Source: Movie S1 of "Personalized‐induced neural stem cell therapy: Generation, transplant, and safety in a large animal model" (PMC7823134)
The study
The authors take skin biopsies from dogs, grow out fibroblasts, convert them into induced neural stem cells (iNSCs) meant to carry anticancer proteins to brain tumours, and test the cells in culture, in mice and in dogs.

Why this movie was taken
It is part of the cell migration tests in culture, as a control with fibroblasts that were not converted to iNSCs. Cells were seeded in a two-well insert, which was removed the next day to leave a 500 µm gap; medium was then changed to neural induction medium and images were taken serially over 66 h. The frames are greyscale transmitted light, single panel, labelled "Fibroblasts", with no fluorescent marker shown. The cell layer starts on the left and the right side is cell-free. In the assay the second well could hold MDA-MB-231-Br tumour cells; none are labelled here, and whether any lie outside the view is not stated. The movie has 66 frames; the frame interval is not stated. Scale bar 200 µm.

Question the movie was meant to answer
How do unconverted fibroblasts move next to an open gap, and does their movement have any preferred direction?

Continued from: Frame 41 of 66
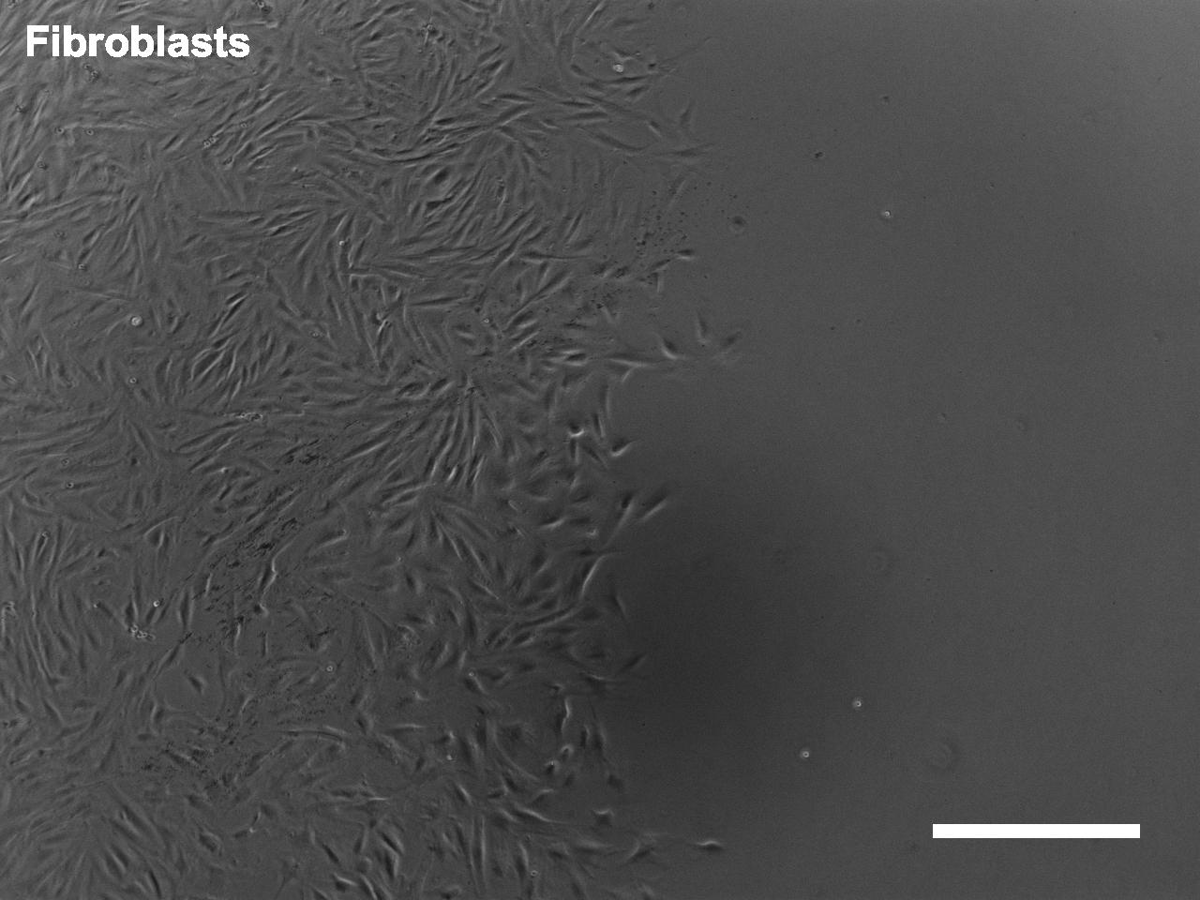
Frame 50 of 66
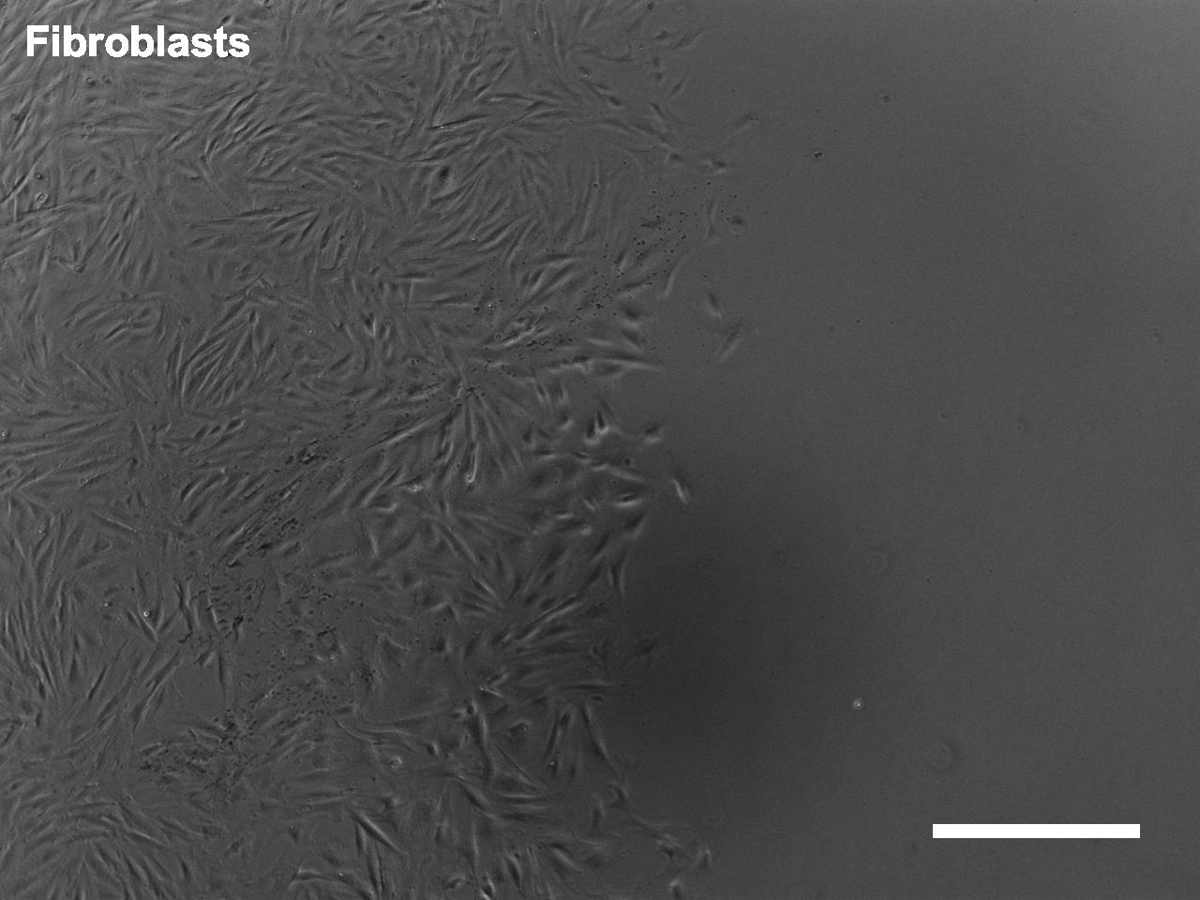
The fibroblasts still advance one at a time, but one at the mid-front now completes a clear outward crawling step. The leading member of the paired spindles first stretches into the gap, then draws its rear in and shortens, leaving its body about 25–30 µm farther out. That order fits protrusion and new adhesion, followed by rear release and actomyosin contraction. It then turns to lie more nearly along the front, so the polarity is not kept. Its partner stays with the layer.

The denser front gains roughly 20–40 µm as narrow cells line its edge. The scouts stop moving outward: the lower one ends its run and stays within about 5 µm, and the upper one mostly shifts along the front. The cluster below mid-front gains little. At the sparse end, the lone cell gains little while elongated cells reach it from behind, forming a loose chain.

At the site of the probable division, a second compact body separates from the upper end of the spindle about two frames later, so there is one cell more than before the rounding. This strengthens the case for division, unless a neighbour moved in. A bright round body deeper in the layer appears only briefly, so it may be rounding or floating.

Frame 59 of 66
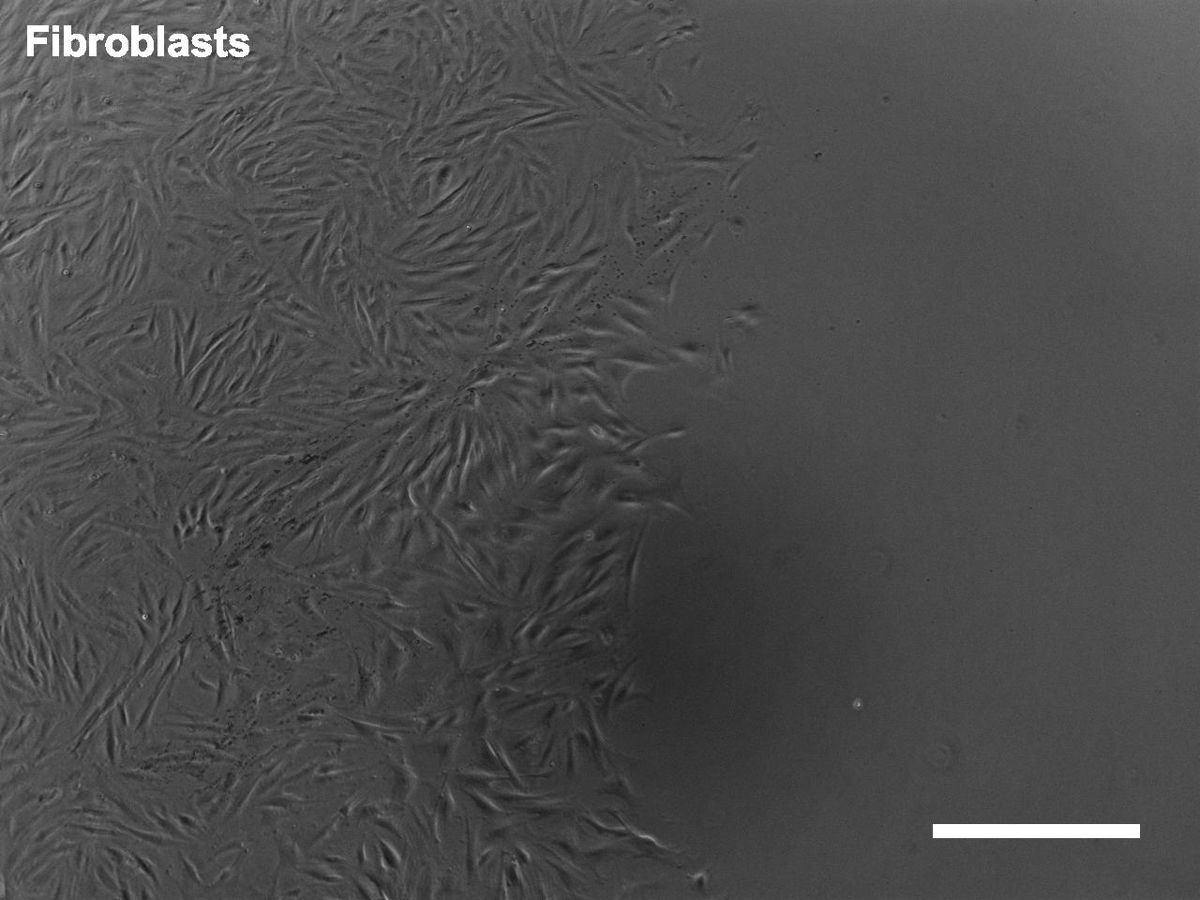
The fibroblast layer fills in behind its few leading cells, and one more cell works loose from it. At mid-front, a spindle pointing into the gap extends roughly 35–40 µm and nearly reaches the scouts. The upper scout gains about 30–35 µm, mostly late in the interval, while its companion stays near its old outward position. Below them, a compact edge cell rounds for a single frame, re-spreads as one cell and crawls about 35 µm out, clear of the layer, before slipping back about 10 µm with a tail touching the edge. Edge cells have come level with the spindle that stepped out earlier, which has turned outward again but scarcely advanced. Crowding and contact behind these cells probably bias protrusion outward.

Elsewhere polarity does not persist. Below mid-front, a long spindle lies along the boundary. At the sparse end the leader goes out about 20 µm and comes back, and its chain lengthens mainly along the front.

Inside the layer, aligned streams keep extending. Near the edge, one of two neighbours becomes two-lobed and three bodies lie there a few frames later, a possible division. The other neighbour rounds and stays bright-rimmed for about five frames; if those are hours, that is long for ordinary mitosis, so arrest, loosening or death is possible.

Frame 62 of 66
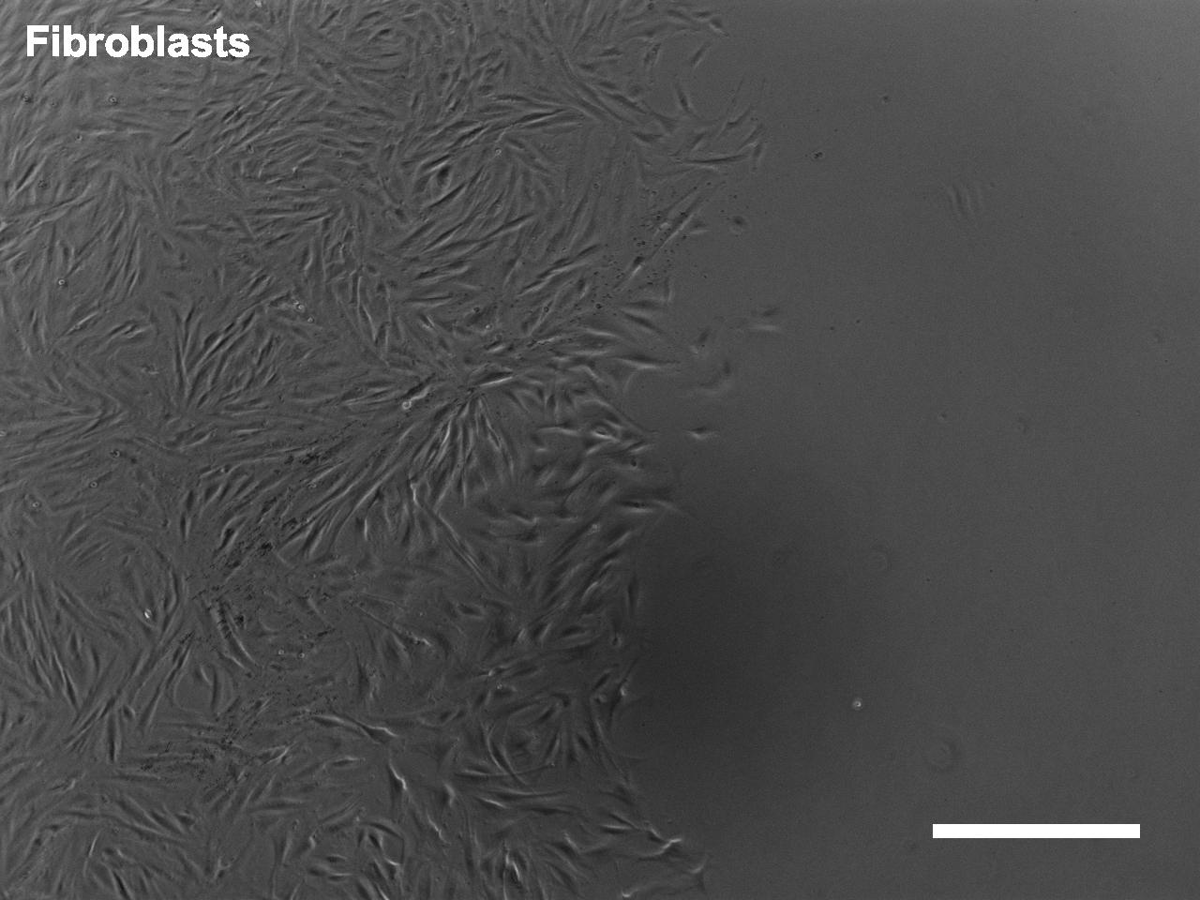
Single fibroblasts are again leaving the front by crawling steps that separate them from the layer. The compact cell below the scouts, which had worked loose and then slipped back, lets go of its tail and moves its body about 20–25 µm outward in steady increments, ending as a short cell clear of its neighbours. Above it, the spindle nearing the scouts shortens into a compact body close to its former tip. Both fit rear release with actomyosin drawing the cell toward established front adhesions, so filling-in behind the leaders does not stop cells from escaping.

Polarity still differs between close neighbours. The upper scout elongates outward by about 15–20 µm, while its companion turns and slides along the front. Cells at the dense end splay in several directions, with little gain at the most advanced tips, and the sparse-end chain barely advances.

The bright oval near the edge persists without clear daughters, further weakening mitosis. Two interior spindles look narrower and brighter-edged, possibly from contraction, but sharper focus could contribute.

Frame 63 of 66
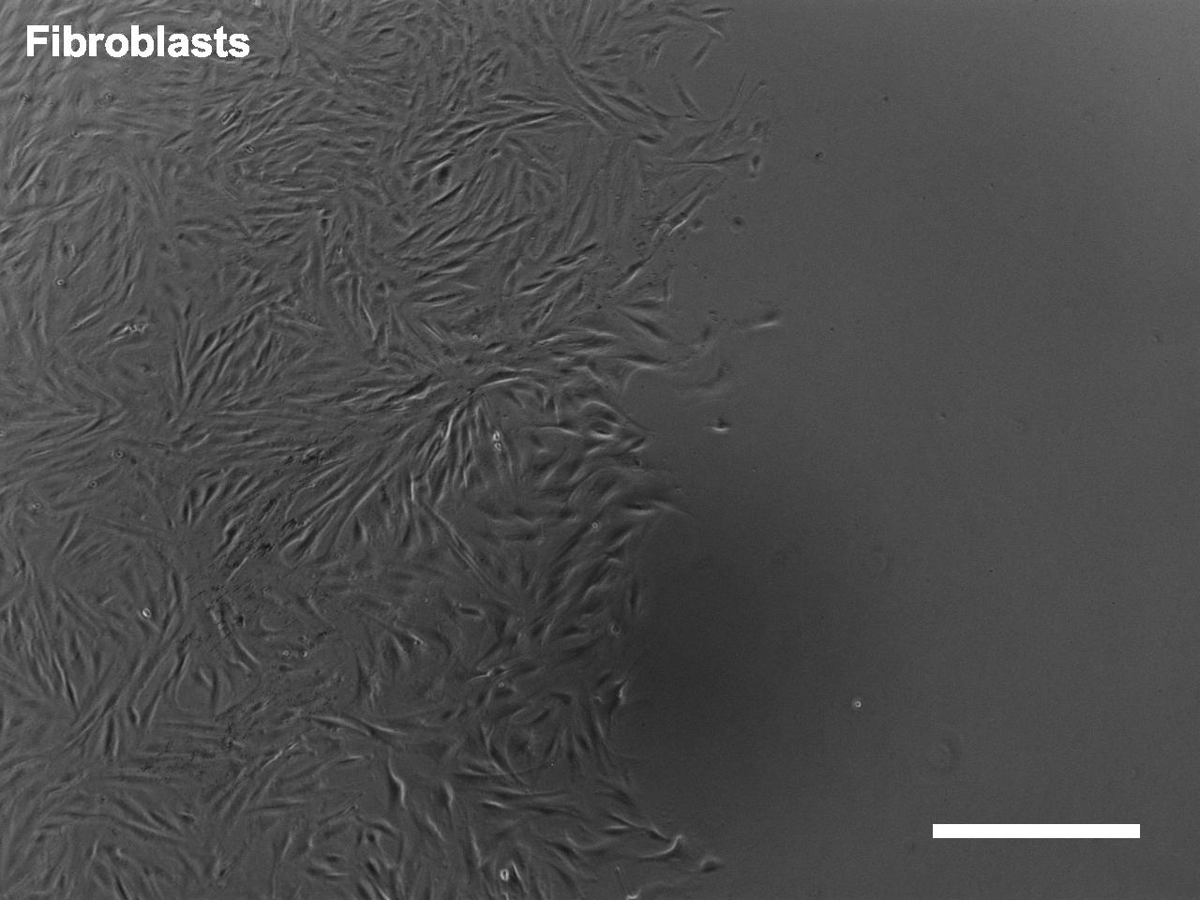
The fibroblast that crawled free of the layer below the scouts keeps going, so its outward polarity has outlasted a single step. Its body moves about 20 µm farther into the gap in this one interval, bending slightly toward the scouts, and becomes more compact, as expected if its rear releases and actomyosin pulls the body onto newer front adhesions. At the sparse end, the leading cell also extends roughly 15 µm outward with a compact tip, while the cells behind it stay in the chain. The upper scout and the pointed cells between these two sites barely advance, so movement remains individual.

Inside the layer, two small bright bodies appear close together among spindles. They may be new daughters, but similar pairs vanished earlier, so floating debris is also possible. The persistent oval near the edge now looks broader and less bright-rimmed, perhaps re-spreading as one cell, which would argue against death, though a focus change could contribute.

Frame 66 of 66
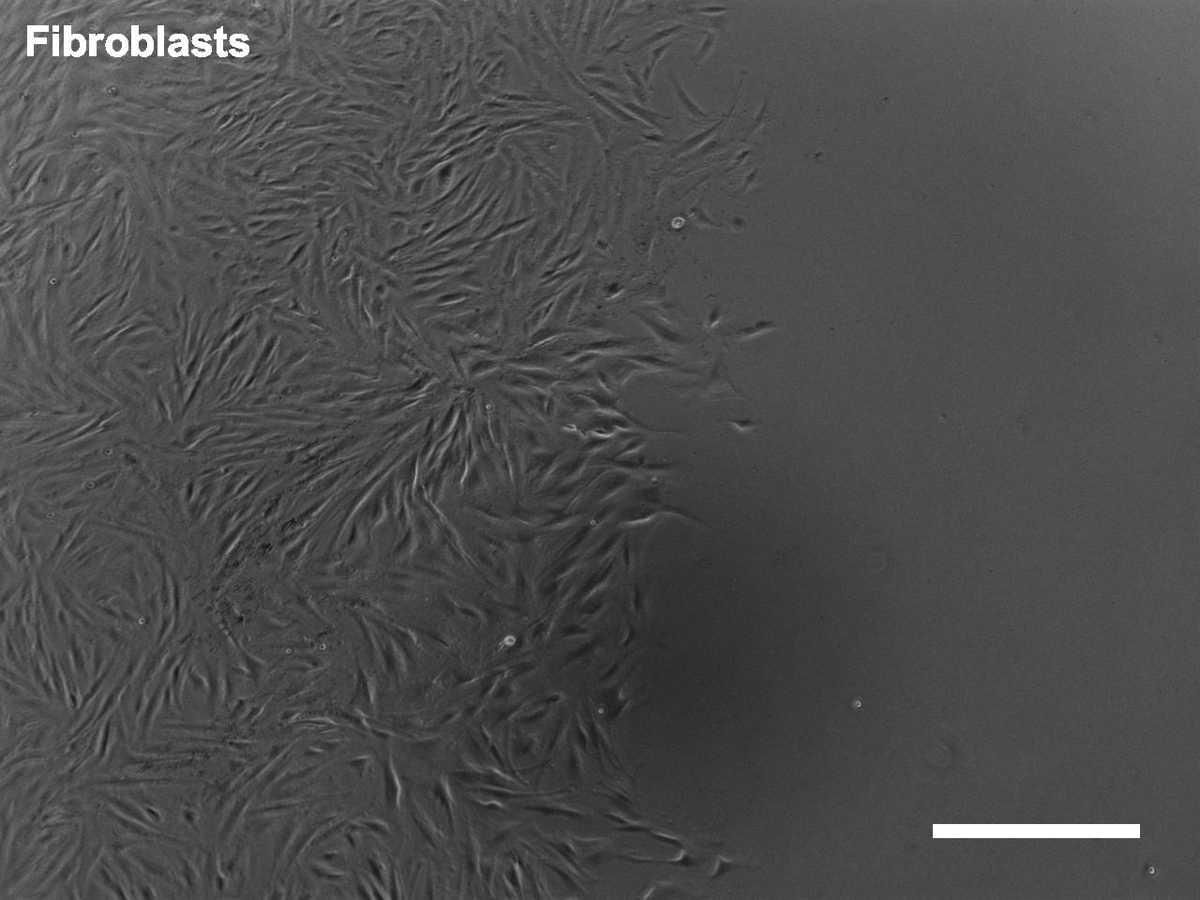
The fibroblasts end the movie as they behaved throughout, with a few cells crawling outward while most of the edge holds. The cell that left the layer below mid-front paused, then stretched and gained roughly 20–25 µm late in the interval, so its outward polarity survived a stall. The sparse-end leader extends a thin process and gains about 10–15 µm, while the upper scout and dense-end tips make no clear advance.

Near the dense edge, a spindle gave way to a bright round body that stays rounded to the end; mitosis or loosening are both possible. Beside the former persistent oval, another round body became two bright-edged profiles, a possible but unproven division. Frame 63's suspected daughters vanished, which weakens that reading.

Overall, leaders lie perhaps 100 µm beyond the original edge and the gap remains largely open. Crowding-biased, mostly individual crawling, probably helped by some division, explains this without an attractant, though the movie cannot exclude one.

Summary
The fibroblasts spread as individually crawling mesenchymal cells. Rac/Arp2/3-driven protrusions probably explore free substrate, integrin adhesions hold some of them, and actomyosin draws the rear in; the movie shows the shapes and steps, not these molecules. Times assume 66 evenly spaced frames over 66 h. For about the first 8–10 h most of the edge held, with its processes kept out but not pulling cells forward, while one cell left. By 16–25 h cells were clearly motile, but many filled bare pockets inside the layer, most of which had closed by about 26 h. From about 29 h single cells made outward runs, some long, while others stalled, turned or reversed. A few cells probably divided, most convincingly around 40–43 h, but several rounded cells simply re-spread as one. Comparing start and end, the front gained roughly 90–100 µm at its dense end and on average about 50–80 µm at its sparse end, whose leaders reached 100–120 µm, but only about 15–45 µm below mid-front. Much of the gap stayed open.

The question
Unconverted fibroblasts move slowly and mostly singly, with net outward spread of about 0.3–1.5 µm/h. Individual runs reached 7–10 µm/h: one cell covered about 90 µm in frames 29–41, another about 85 µm in frames 52–66 with pauses and a step back. Direction held mainly while cells were leaving the layer. Once isolated, the first scout wandered within about 30 µm for some 25 frames and the second stopped. This fits contact inhibition of locomotion, in which cells repolarise away from contact (PMC4761371), and needs no attractant, though none is excluded. Frames 1–9 show the delay, 17–26 movement into internal space, 26–35 a reversal beside a sustained run, 52–66 another run. Preferred direction is answered only partly. In a companion movie of fibroblasts facing tumour cells, most of the fibroblast edge also moved little, apart from a few tongues, while cells spread from the tumour side; that layer was denser and its gap narrower, so it is not a matched test.

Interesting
1. Spindles come to radiate from a point behind mid-front, visible by frame 35 and stronger in frame 66. This could be a defect in the alignment of elongated cells; fibroblasts made to adopt such +1 defects become denser there, which was attributed to shape-dependent division rather than migration (PMC10372565). Dark residue lies at the centre and could pin cells instead. I am confident of the pattern, not its cause. Orientation mapping, nuclear counts and a residue-free substrate would test it.

2. The front below mid-front lags while both ends advance. Stronger cell–cell cohesion, slower local division or residue on the substrate could explain this. The lag is clear; the cause is a guess. Repeat wells, nuclear tracking and uniform matrix coating would separate these.

3. Some rounded cells persist or flatten without resolved daughters, notably at mid-front in frames 7–8 and 25–27 and the oval near the edge from frame 55 to about 62. Interphase cells that partly detach also round through actomyosin contraction (PMC10165398), so induction medium might loosen adhesion or prolong mitosis; confidence is low. Imaging H2B, a death dye and paxillin in induction versus growth medium would distinguish them.

